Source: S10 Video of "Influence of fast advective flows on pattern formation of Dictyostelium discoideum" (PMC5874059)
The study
The authors put starved Dictyostelium discoideum AX2-214 cells in a microfluidic channel (2 mm wide, 50 mm long, about 0.1 mm high), pass buffer over them, and test how flow affects their cAMP signalling. Flow carries extracellular cAMP downstream; the cells stay attached to the substrate.

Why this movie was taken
To record the response to abrupt changes in flow. There is no flow at first; flow of 1 mm/min is switched on at 4 h 27 min and off at 5 h 21 min. No fluorescent marker is used. Rows, top to bottom: original dark-field image; subtracted (image n from n+3) and band-pass filtered image; local phase calculated from the filtered image (colour bar −π to π). Contrast reflects cell shape: light bands mean elongated cells and high cAMP, dark bands rounder cells and low cAMP. Buffer is pumped out at the right in the setup shown; flow direction is not labelled here. Images were recorded every 20 s; the clock (h:min, probably since starvation began) runs from 3:44 to 7:04. Scale bar 2 mm.

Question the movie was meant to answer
What spatial patterns of signalling activity, if any, are seen before, during and after the flow, and do they differ?

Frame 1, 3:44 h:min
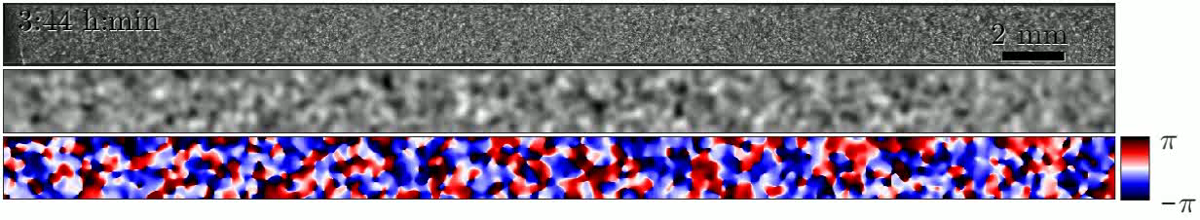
The channel floor carries a lawn of starved Dictyostelium amoebae, a population that signals as an excitable medium. From other work, cAMP binding the receptor CAR1 makes a cell activate adenylyl cyclase A and secrete more cAMP, which excites its neighbours. The receptor pathway then adapts and phosphodiesterase degrades the signal, leaving the cell briefly refractory, so pulses travel as waves every several minutes. Cells elongate as cAMP rises and round up as it falls, which is how unlabelled dark-field images can report signalling. Switching flow on and off will test what happens when extracellular cAMP is carried downstream while its attached sources stay put, coupling cells more strongly in one direction than diffusion alone does.

At 3:44, without flow, the population shows no long-range coordination. The lawn is evenly spread, with no light or dark bands and no aggregates. The filtered signal is a fine mottle, and its phase breaks into small irregular patches, a few tenths of a millimetre across, with no ordered fronts, targets or spirals. Probably the cells are still building up their signalling machinery, or firing weakly and locally. The patches alone do not prove local oscillation, because a phase is assigned even to filtered noise.

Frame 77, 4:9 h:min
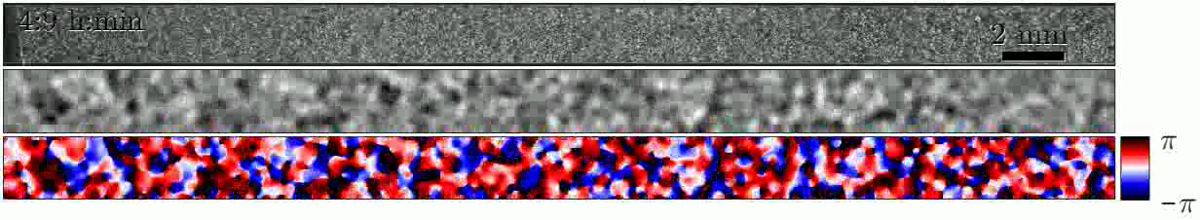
The amoebae begin to relay weak cAMP waves in still buffer, although single images still look almost uniformly mottled. From about 3:55 to 4:00, faint fronts creep along the channel at about 0.3 mm/min, a typical speed for relay by diffusion alone, and around 4:05 to 4:10 at least two span most of its width between 22 and 26 mm from the upstream end. One of them stops near 4:10 where it appears to meet a faint front travelling the other way, as expected when two waves run into each other's refractory cells. About 3 mm from the upstream end, cells probably form a local source that sends waves both ways.

The contrast is low, so each pulse probably recruits only part of the lawn, because CAR1 and adenylyl cyclase A are still building up. The phase patches look jumbled at any one moment because weak fronts are buried among cells changing shape independently. In a companion recording without flow, cells of similar clock age also go from mottle to travelling waves over these minutes, so development alone can bring relay on. The lawn stays even, without aggregates, and the cells will meet the flow with a weak relay already running.

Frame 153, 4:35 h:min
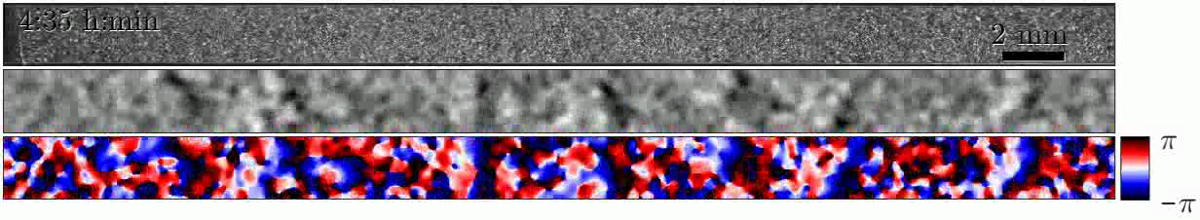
The flow strengthens and speeds up a relay that the amoebae had already started. Before 4:27 weak fronts pass similar places every nine to ten minutes at about 0.3 mm/min. Most travel toward the presumed outlet, but near the upstream end some travel the opposite way. Within two minutes of onset the existing fronts broaden into bands a few millimetres apart, and between 4:29 and 4:31 they leap forward at roughly 1 mm/min before settling near 0.6. The last upstream-directed front fades by about 4:31, and every front then moves downstream.

Probably flow carries each group's cAMP onto recovered cells ahead before phosphodiesterase destroys it, so many fire almost together, while a wave heading upstream loses its signal behind it. Flow may also dilute secreted phosphodiesterase. Development contributes too: in a companion recording without flow, waves become strong at a similar clock age. The abrupt gain in speed and the loss of upstream waves are the parts best attributed to flow.

By 4:35 the bands persist but are more broken, with disordered patches between them, so coordination is still partial. The lawn stays evenly spread, without aggregates.

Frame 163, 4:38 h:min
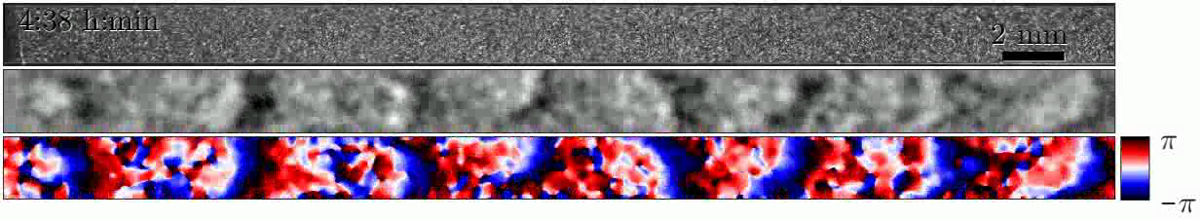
The amoebae now relay cAMP as a train of travelling waves, and individual fronts can be followed moving toward the presumed outlet. They advance 2.0 to 2.2 mm in about 3.3 minutes, near 0.65 mm/min. That is twice the speed of the weak fronts before flow, yet slower than the imposed 1 mm/min. Since the cells stay attached, flow probably carries each pulse to fresh, excitable cells downstream, which re-amplify it.

The patchy fronts of 4:35 have joined into about eight bands spanning most of the channel width, 4–6 mm apart, and one of these has appeared near the upstream end. Spacing and speed imply a cycle of about 6–8 minutes, plausible for receptor adaptation and recovery. The downstream bulge may reflect slower transport near the side walls. Phase remains jumbled between fronts, where cells change shape weakly or out of step.

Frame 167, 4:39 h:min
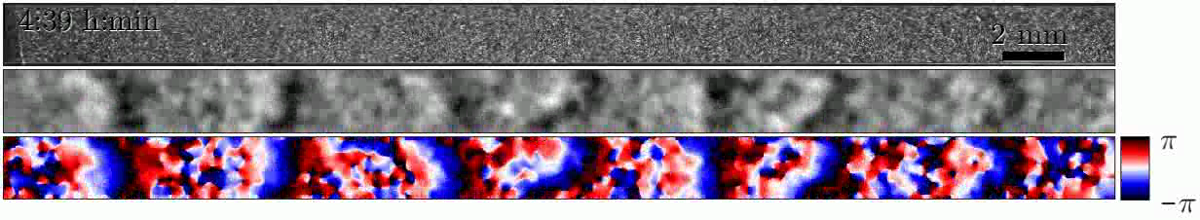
The amoebae keep relaying cAMP downstream, and the fronts now move almost as fast as the buffer. Six clear fronts each advance about 0.9 to 1.3 mm in 80 s, or 0.7 to 1 mm/min, faster than a few minutes ago but not faster than the mean flow of 1 mm/min. With fronts about 4–5.5 mm apart, a pulse should reach a given cell every five to six minutes, which leaves time to adapt and recover.

Advection probably sets most of this pace, because cAMP released at one front is swept onto the cells ahead, which then fire and renew it. Relay must be renewing the pulse, since cAMP carried passively would spread out and be degraded as it travelled.

The front nearest the outlet leaves view. The next upstream is broken across the channel, and cells behind it stay disordered, so coordination remains incomplete.

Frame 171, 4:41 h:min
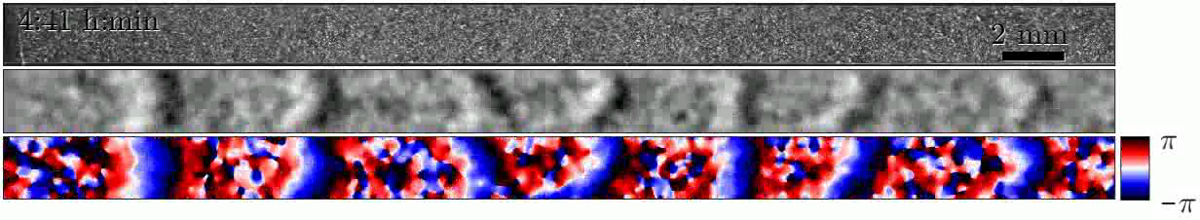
The amoebae now sustain an ordered wave train: seven fronts move downstream without merging, splitting or dying. Their bands have become narrower and more continuous, and the broken front nearest the outlet has partly knitted together, so more cells across the channel now fire in step.

The fronts each advance about 1 to 1.5 mm in 80 s, or 0.75 to 1.1 mm/min, so they still travel close to the mean flow speed. With fronts 4 to 5.5 mm apart, the implied cycle is about five to six minutes, short but long enough for receptor adaptation and recovery.

Each shape-change band is only 1 to 2 mm wide, so cells probably respond briefly, then spend most of the cycle recovering, with phase still jumbled. No new front has yet formed in the upstream 5 mm.

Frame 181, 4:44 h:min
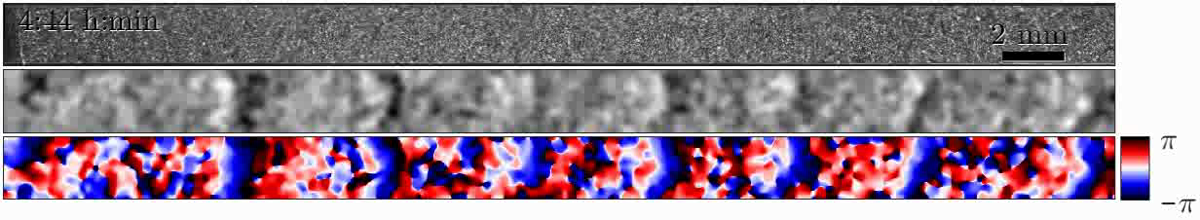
The amoebae keep relaying the same seven fronts downstream, and a new wave probably starts near the upstream end. There, cells show a dark leading edge and the matching phase sequence within about 1 mm of the visible end, roughly 7 mm behind the next front. If it persists, this upstream region can fire again once its cells recover, replacing waves carried toward the outlet.

Over 3.3 minutes the fronts advance about 1.5 to 2.6 mm, or 0.45 to 0.8 mm/min, so the train has slowed from about 0.9 mm/min. Every front slows within the same minute or two, which suggests a shared cause such as uneven pumping more than a local change in the cells. The two most upstream fronts, with wide gaps ahead, travel fastest, perhaps because they meet better-recovered cells. Successive waves still reach most cells every six to nine minutes.

The third and fifth fronts fade and fragment, so fewer cells there change shape together. Incomplete recovery, or cAMP diluted by flow, could explain this. Cells show no aggregation.

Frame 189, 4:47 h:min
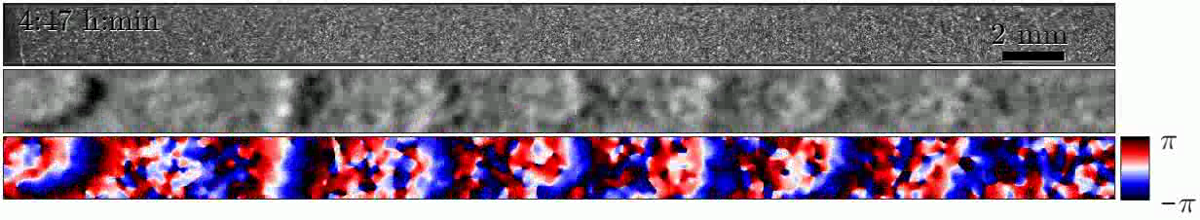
The upstream cells have launched a new wave, confirming the start suspected at 4:44. Their ragged response has become a strong crescent-shaped front about 2.5 mm from the visible end, bulging downstream with a tail lagging along one side wall. The train is therefore being replenished as its oldest front leaves toward the outlet. Probably these cells are a recurrent source, or incoming cAMP-free buffer helps them recover and fire, as in some models; a source beyond the view remains possible.

All fronts advance about 1.4 to 1.8 mm in roughly 2.7 min, or 0.5 to 0.7 mm/min. This near-uniform speed weakens my suggestion that better-recovered cells ahead make some fronts faster. At 4 to 5 mm spacing, most cells fire every 6 to 9 minutes; the new front follows about 6.5 mm behind, nearer 10 minutes.

The third and fifth fronts persist, so their fading did not mean failure of relay. The front now nearest the outlet is weak and broken, suggesting fewer synchronized cells there.

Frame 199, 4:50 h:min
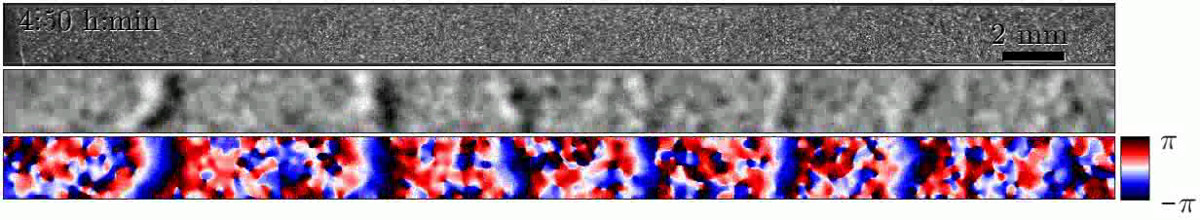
The amoebae keep passing the whole train downstream, with the upstream waves slightly faster than those ahead. The fronts advance about 2.0 to 2.7 mm in 3.3 minutes. The two most upstream move near 0.8 mm/min and the others at 0.6 to 0.7 mm/min, somewhat quicker than a few minutes ago but still below the mean flow. At 4 to 5 mm apart, a wave reaches most cells every six to seven minutes. The youngest front still follows 7 mm behind, giving the cells it meets nearer nine minutes to recover.

The youngest front also straightens: its lag along one side wall shortens from about 2 mm to 1 mm, probably because cAMP spreading sideways helps the slower edge catch up. The two most upstream fronts are also the strongest, while those nearer the outlet remain faint. Longer recovery cannot fully explain this, since the second has ordinary spacing ahead; perhaps fresh buffer upstream keeps background cAMP low.

The cells have not launched another wave in the 5 mm behind the youngest front, so the upstream source has not yet fired again.

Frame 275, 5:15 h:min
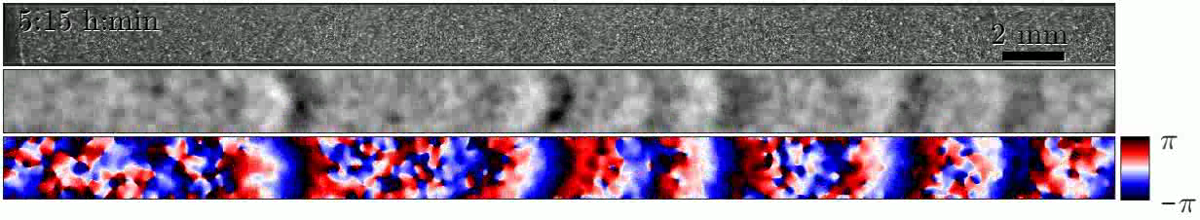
The upstream cells fire three more times, and the new fronts pass about 4.7 mm from the visible end near 4:56, 5:02 and 5:11, each first visible a few minutes earlier. That supports a recurrent source there or just beyond view. Firings are unequal, roughly 6 to 9 minutes apart, and the newest front trails by 8 to 9 mm. The first two lag along one side wall and the third along the other, yet each spans the channel more evenly within about four minutes. Probably the initiation site varies, and sideways cAMP spread evens out the front.

The waves also speed up. The youngest front of 4:50 travels about 24 mm in 25 minutes, roughly 0.95 mm/min, close to the mean flow speed and faster than the 0.6 to 0.8 mm/min of 4:44 to 4:50. The older front ahead averages nearer 0.8 mm/min, so their gap shrinks from 7 to about 3.5 mm. Better-recovered cells ahead may speed the follower, though growing excitability with development or local differences could also contribute.

Only five clear fronts now remain, more widely spaced upstream, and the cells show no visible aggregates.

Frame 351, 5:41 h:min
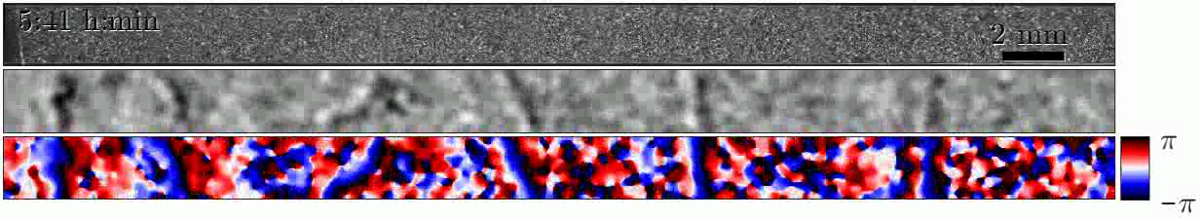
The amoebae keep relaying cAMP after flow stops at 5:21, but the waves slow to less than half their speed. Fronts travel at 0.9 to 1 mm/min before the stop, then at about 0.35 mm/min from roughly 5:24, matching the weak fronts seen before flow. Diffusion and relay alone probably now set the pace. Ongoing flow is therefore needed for the speed, not for coordination, although it may have strengthened the relay. Fronts also thin, partly because a slower wave shifts less between subtracted images.

Most fronts keep heading downstream, probably because refractory cells behind them block reversal. By 5:26 to 5:27, however, cells in a wide gap fire a small ring. By 5:29 its upstream side has met the oncoming front and both vanish, consistent with mutual annihilation, while its downstream side continues as the leading front. The wave is thus handed on, with a jump ahead, and cells near the same place probably fire ahead of the next wave around 5:38. Slower waves give cells in wide gaps longer to recover, so local sources can fire. By 5:41 upstream fronts are crooked and irregular; downstream ones remain straighter.

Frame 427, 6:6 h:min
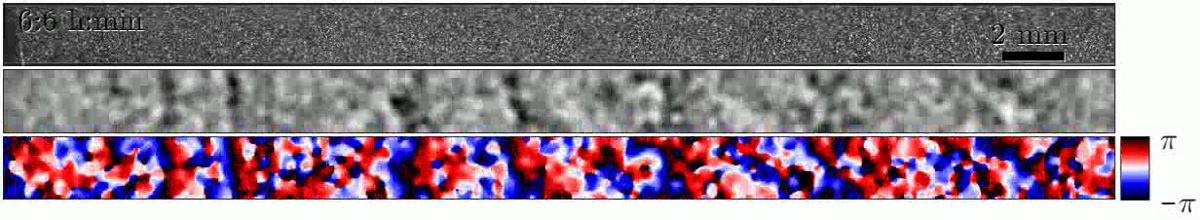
The amoebae keep sending waves along the whole channel without flow, while local sources increasingly break up the train. Between 5:43 and 5:51 cells just ahead of several fronts fire small rings, in mid-channel and near the outlet. Each ring's upstream side meets the oncoming front and disappears, and where the site lies well inside the view its downstream side carries the wave on. Relay is therefore handed forward in jumps, which suggests that cells in the gaps recover fully and are close to firing on their own.

From about 6:00 a group roughly 4 mm from the upstream end becomes a source: waves leave it downstream, and by 6:03 a small ring there also spreads toward the inlet. Waves entering from the upstream end now die against it. Fronts pass 6 mm from that end about every seven minutes, and farther down every eight to nine.

Speed is near 0.35 to 0.5 mm/min through most of the channel, and up to about 0.7 toward the outlet. By 6:06 the fronts nearer the outlet are hard to see in one image, but they still pass there in sequence, so relay is weaker or less synchronous without being lost. Phosphodiesterase, background cAMP or development could reduce the response. Cells still show no aggregates.

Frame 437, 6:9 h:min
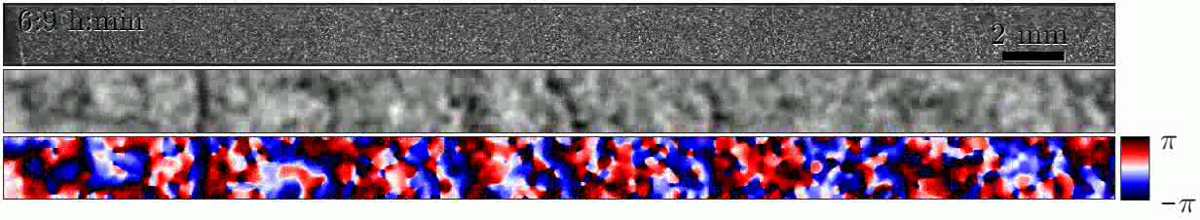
The amoebae keep relaying waves downstream, but one front is passed on by a jump as cells ahead of it fire almost together. The second front from the upstream end is still a band at 6:07; by 6:08 a broad patch just ahead of it has changed shape, and by 6:09 the band is gone, leaving curved phase contours and a dark arc at the patch's far edge, nearly 11 mm from the upstream end. The wave probably continues from that edge. This front had the widest gap ahead, about 5 mm, so those cells were probably well recovered, as at the earlier rings.

The source about 4 mm from the upstream end fires again: its new wave spreads toward the inlet as well as downstream, at about 0.3 mm/min. Elsewhere fronts advance about 1.2 to 2 mm in roughly 3.5 minutes, or 0.35 to 0.6 mm/min, slowest near this source where waves follow most closely, perhaps through less-recovered cells. Faint fronts also continue beyond mid-channel toward the outlet.

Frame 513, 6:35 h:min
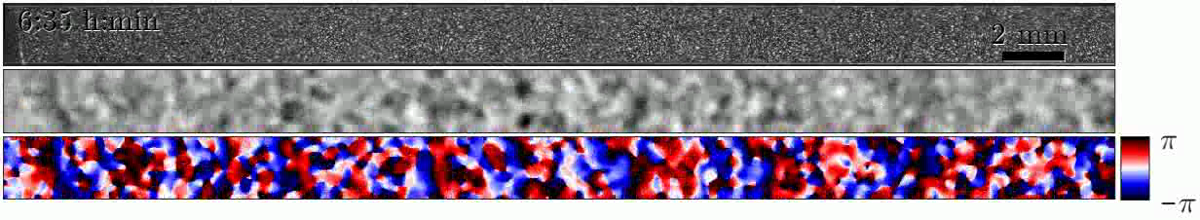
The amoebae keep a rhythmic relay going, now organised by the source about 4 mm from the upstream end. Waves leave it in both directions at 0.3 to 0.35 mm/min: those heading toward the inlet reach the visible end near 6:18, 6:25 and 6:32, and those heading downstream follow one another past 6 to 8 mm about every six minutes. The bands at the upstream end are therefore outgoing waves from this source. No front enters from the inlet any more, probably because the local source leaves the cells there refractory.

The cells pass on fewer waves with distance. Fronts recur about every 6 minutes near the source, 6.7 minutes at 12 to 16 mm and 7 to 8 minutes from 20 mm to the outlet, so some waves fail on the way, probably because cells have not recovered in time. The survivors travel faster, about 0.45 mm/min in mid-channel and 0.65 to 0.75 toward the outlet, as expected in an excitable medium when recovery is longer.

The fronts become narrow and faint. By 6:35 a single image shows little more than dark patches and jumbled phase, although the sequence of passages continues. Shape changes are probably weaker or less synchronous; adaptation to background cAMP or development could explain that. Cells remain unaggregated.

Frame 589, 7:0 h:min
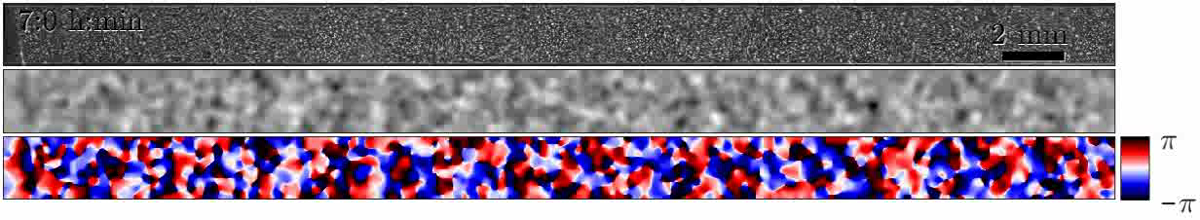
The amoebae go on relaying waves throughout this interval, although individual images look almost jumbled. The source near the upstream end continues to send waves toward the inlet, which reach the visible end about every six minutes, at roughly 6:38, 6:45, 6:51 and 6:56. Downstream of it, fronts follow each other past 8 mm every five to six minutes, past 16 mm every six to seven and near the outlet every seven to eight. They are visible only as narrow, faint bands that creep forward by 0.3 mm/min near the source and 0.45 to 0.6 farther on. Single images miss much of this because a weak front is hard to tell from the mottle until it is followed over several minutes.

The cells' rhythm thus holds even as their visible response shrinks, which suggests that they still signal but fewer change shape together, or each changes less. In other work, waves become more frequent, slower and thinner as Dictyostelium approaches aggregation (PMC10027319), and the close, slow waves near the source resemble that trend. Partial adaptation to background cAMP or accumulated phosphodiesterase could also weaken each pulse. No aggregates are visible 100 minutes after flow stopped.

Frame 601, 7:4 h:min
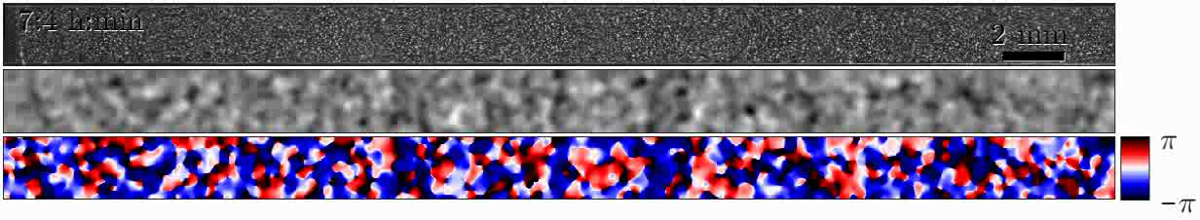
The amoebae end the recording still relaying weak waves. In the last four minutes, faint narrow fronts move outward from the source near the upstream end: some creep toward the inlet and others downstream, each at about 0.3 mm/min. Farther along, a front passes about 20 mm near 7:01, on the same seven-minute rhythm as before. At 7:04 phase looks jumbled in a single image, but fronts spanning much of the channel emerge when the cells are followed along the direction of travel over several minutes. A jumbled phase image is therefore not evidence that relay has stopped.

Overall, cells relay weak, slow waves before flow, a strong channel-spanning train directed downstream during it, and slow waves again afterwards, with rings and then a local source sending waves both ways. Flow mainly sets speed, direction and front shape. In companion recordings, waves also build up without flow, so development probably supplies the ability to relay and may underlie the fading contrast. Cells never visibly aggregate.

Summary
Starved Dictyostelium amoebae form an excitable lawn. From other work, cells that sense cAMP through CAR1 secrete more, then adapt while phosphodiesterase clears the signal, so pulses travel as waves. Here cell shape change is an indirect readout of that relay.

At 3:44 the cells show only jumbled mottle. From about 4:00, without flow, they relay weak fronts at about 0.3 mm/min every nine to ten minutes, some of them directed upstream near the inlet. Within two minutes of flow starting at 4:27, these fronts broaden, speed up and all turn downstream. By 4:38 they form a train, mostly 4–5.5 mm apart, travelling at 0.6–0.9 mm/min and later nearly 1 mm/min, and upstream cells replenish it every 6–10 minutes. Flow probably carries each pulse to excitable cells, which re-amplify it.

After flow stops at 5:21, the cells keep relaying at about 0.35–0.5 mm/min in most of the channel. Rings fire ahead of fronts, and from about 6:00 a source some 4 mm from the upstream end sends waves both ways about every six minutes. The fronts become narrow and faint but continue to 7:04. No aggregates become visible.

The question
The patterns differ in the three periods. Before flow, after an initially patternless phase, cells relay weak, slow fronts in both directions. During flow, they form a strong train of channel-spanning, outlet-bulging fronts, all moving downstream two to three times faster (4:39, 5:15). After flow, fronts fall back to roughly their earlier speed, become thin and crooked, meet rings fired in the gaps (5:27, 5:43–5:51) and are finally organised by a source emitting both upstream and downstream (after about 6:00).

The movie answers the descriptive question clearly, except that the early and late fronts are easy to miss in single images; they stand out when followed in time. Flow is well supported as the cause of the changes in speed and direction, because these follow both switches within minutes. It is not required for waves: a companion recording without flow also develops waves at about 0.3–0.4 mm/min by about 4:15, and they fade in part of its channel after about 6:00. Growing and fading strength may therefore reflect development, and batches may differ.

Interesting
1. Upstream cells repeatedly launch fronts during flow, lagging along different side walls. They may include a recurrent source, or incoming cAMP-free buffer may make them fire. Recurrence is well supported; its origin is uncertain, since a source could lie beyond view. Image the inlet with a cAMP FRET reporter and add low cAMP to the inflow.

2. Cells in wide gaps fire rings ahead of oncoming fronts after flow stops, and the rings' downstream sides often carry the wave on. Slower waves may give local sources time to recover and fire. I am confident of the rings, less of the cause. Compare ring frequency across wave spacings set by timed cAMP pulses.

3. A single source about 4 mm from the upstream end takes over after flow, yet its rhythm is not transmitted intact: waves recur about every 6 minutes near it and every 7–8 minutes near the outlet, where they also travel faster. Incomplete recovery probably makes some waves fail. The recurrence times are clear; the mechanism is a guess. Pace the source at set intervals, vary phosphodiesterase in the buffer, and restart flow late to see whether upstream waves vanish again.

